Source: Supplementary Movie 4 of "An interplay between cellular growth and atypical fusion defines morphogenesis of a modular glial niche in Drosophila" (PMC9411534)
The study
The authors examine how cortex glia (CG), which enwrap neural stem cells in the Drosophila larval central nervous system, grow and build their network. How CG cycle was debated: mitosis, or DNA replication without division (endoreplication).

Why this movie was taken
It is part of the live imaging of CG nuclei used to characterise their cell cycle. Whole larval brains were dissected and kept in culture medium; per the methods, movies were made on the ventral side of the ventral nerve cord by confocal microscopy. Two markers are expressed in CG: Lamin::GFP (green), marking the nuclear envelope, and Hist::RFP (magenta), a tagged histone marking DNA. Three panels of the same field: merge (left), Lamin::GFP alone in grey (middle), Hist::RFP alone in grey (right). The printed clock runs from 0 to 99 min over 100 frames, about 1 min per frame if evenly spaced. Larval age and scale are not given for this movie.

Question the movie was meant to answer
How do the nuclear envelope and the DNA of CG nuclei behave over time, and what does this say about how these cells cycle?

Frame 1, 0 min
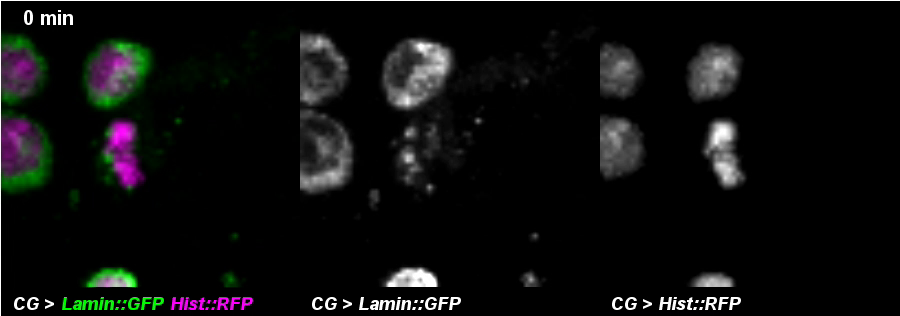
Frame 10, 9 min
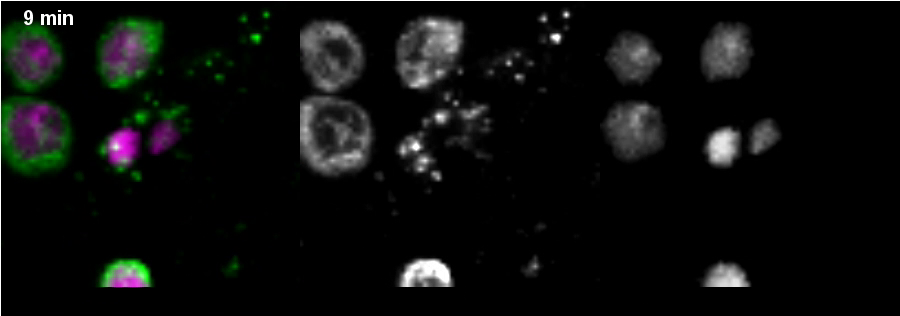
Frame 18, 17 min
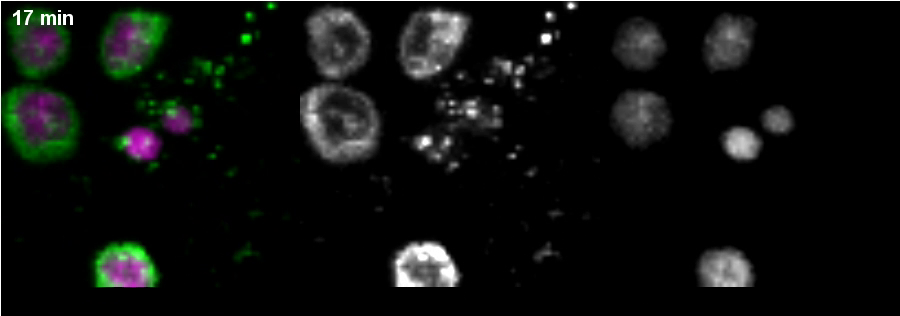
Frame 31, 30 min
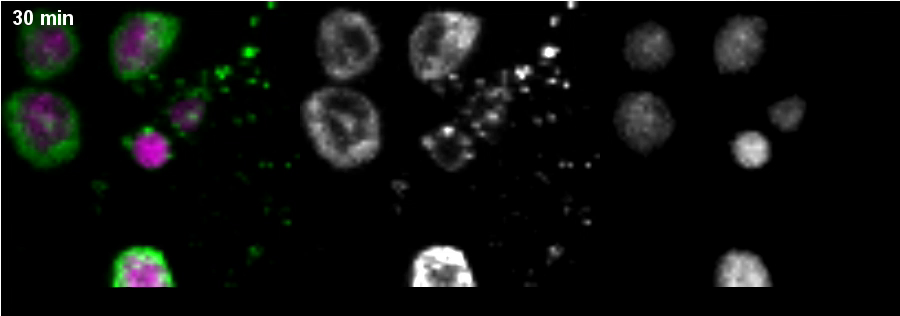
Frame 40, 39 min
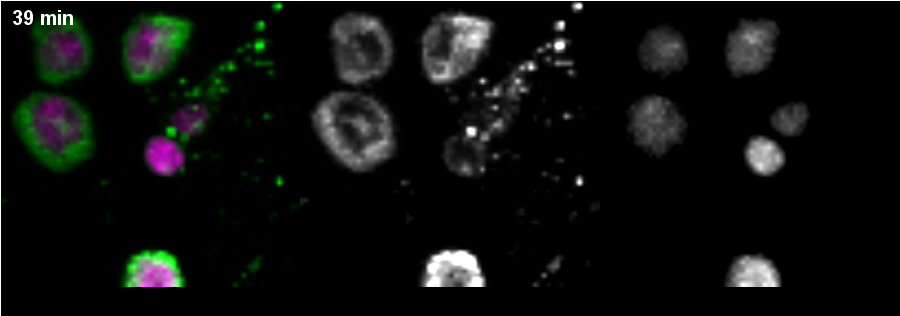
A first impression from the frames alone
Dispersed lamin turns from faint haze into a chain of bright puncta far from the chromosomes, at about anaphase. At 0-2 min the area beyond the plate holds only faint, diffuse Lamin::GFP and a few weak dots. By 5-8 min, as the chromatin splits, bright puncta appear several nuclear diameters away, and by 14-22 min they form a chain leading back to the daughters. Lamins are known to become soluble or membrane-dispersed when mitotic kinases are high. Inference: lamin released by this nucleus spreads through a long glial process, and mitotic exit lets it condense at remote sites (ER, annulate lamellae-like membrane or aggregates) before chromatin captures it. That would be a cytoplasm-wide readout of mitotic exit and could explain why the nuclear rim returns slowly. The notes mention distant puncta only as being of uncertain origin. A focal shift could also bring existing puncta into view, and the left neighbours also come further into the field at this time.

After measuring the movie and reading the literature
Faint lamin becomes bright specks during nuclear division
In the one dividing brain glial nucleus that could be examined, faint lamin (nuclear-shell protein) in a nearby strip of cytoplasm gave way to bright specks within a few minutes of the chromosomes separating, and specks stayed in that strip to the end of the recording; why this happens was not tested.

When a nucleus divides, its lamin shell is taken apart and later rebuilt on the separated chromosomes. The question is what lamin does in between, in a glial cell whose cytoplasm reaches far from the nucleus. The decisive tests, several divisions, full z-stacks and a membrane marker, cannot be run: this is 1 of 1 division, and 0 of 4 other movies opened carry lamin.

The reported change is there. At metaphase a dim strip of Lamin::GFP lies beyond the upper neighbour, with almost no puncta. After drift correction, its haze covers 1,550-1,807 pixels in frames 1-5 and 730 by frame 13, while puncta go from 0-2 to 6 and their signal from 2.8 to 37 thousand units. The chromatin widens at frames 6-7 and is split by frame 8. The farthest puncta jump at frame 6, the middle ones at frames 8-9, and those by the dim daughter at about frame 12.

Several measurements count against a simple haze-to-puncta conversion. Weak tip puncta precede visible separation. Total signal in the strip triples, and its haze partly rebounds after frame 14. Near the dim daughter the haze measure rises, and the lower control region also gains puncta later. A test for formation in place was uninformative.

Focus is the main rival. The field slides and both neighbours lose about a quarter of their histone signal by frame 21. Yet the upper neighbour's lamin hardly changes, and puncta remain when its histone recovers at frames 51-71. The lower-left neighbour does not recover, so this test is incomplete.

My best reading, about 50%, is that dispersed lamin re-assembles locally as mitotic kinases fall, perhaps exaggerated by driven expression. The mitotic solubility of lamin Dm is known; the mechanism here is inferred. These glia share cytoplasm and divide in synchrony, so a hidden second nucleus could be the source. Capture of the puncta by chromatin is not supported: spots remain in the strip to 99 min although the brighter daughter has a rim.

The paper prints stills showing the puncta in Supplementary Fig. 3c but says only that the envelope breaks down and reforms. The nearest study opened films Lamin-GFP through anaphase in fly cells and reports aggregates after loss of Ankle2 or BAF; lamin B condensates in rat cells have the opposite timing. What is left as new is one example of puncta appearing far from chromatin at about anaphase: a lead, not a finding.

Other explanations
1. Focal or tissue shift bringing existing puncta into view (about 30%). For: XY drift is fast at frames 4-11; both neighbours' histone signal drops about a quarter; the upper neighbour's lamin texture correlation drops 0.92 to 0.76 by frame 10; arm total signal rises. Against: neighbour lamin intensity barely changes; puncta persist after histone recovery in the upper neighbour; arm haze fades as puncta rise; lower-right puncta do not brighten. The lower-left neighbour does not recover (59-64 at frames 51-71), so the return-of-focus test is incomplete.
2. Lamin from another, out-of-plane nucleus of the same syncytium dividing in synchrony (about 12%). For: the paper reports synchronous mitoses and shared cytoplasm (Movie 5). Against: no second mitotic chromatin in the field.
3. Pre-existing aggregates or lysosome-like bodies moving along the process (about 8%). For: puncta already present at frame 1 elsewhere, long-lived, and new ones in the lower region later. Against: the near-empty arm fills in minutes with haze loss.
4. Annulate lamellae as the identity of the puncta: disfavoured, since Lamin A and B1 did not co-localise with them in mammalian cells (PMC13180977); no fly test.

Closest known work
NEAREST: PMC11379398 (opened in part): live Lamin-GFP with H2A-RFP in fly D-Mel cells timed from anaphase. Same markers and timing; it measures recruitment to nuclei, and lamin aggregates there follow Ankle2 or BAF loss.
PMC3290585 (opened in part): lamin Dm is soluble in mitosis and re-assembles on dephosphorylation. Same principle; the passages read show no remote puncta.
PMC12852427 (opened in part): lamin B in peripheral condensates of rat cells. Also remote bodies, but they form in prometaphase and go at telophase, the opposite timing.
PMC8491657 (opened in part): fly neural stem cells keep a mitotic lamina.
PMC13180977 (opened in part): annulate lamellae foci without lamins.
PMC11835388 (opened in part): nothing on lamin puncta in the passages found.
PMC10353892 (abstract only).
LEFT AS NEW: only the appearance, in one division, of puncta far from chromatin at about anaphase in a glial strip.

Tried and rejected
Spliced or repeated frames: none. Bleaching or gain change: neighbour lamin mean stays about level to frame 71 while arm puncta signal rises about 20-fold by frame 19. Footprint-overlap test for formation in place: came out uninformative. Mass-conserving conversion of visible haze: rejected, total rises about 3-fold. Consumption of puncta by the rim: not seen. Other movies as controls: no lamin channel. Ten literature searches found no report of remote wild-type lamin puncta forming at anaphase; they cover titles and abstracts of open papers only.

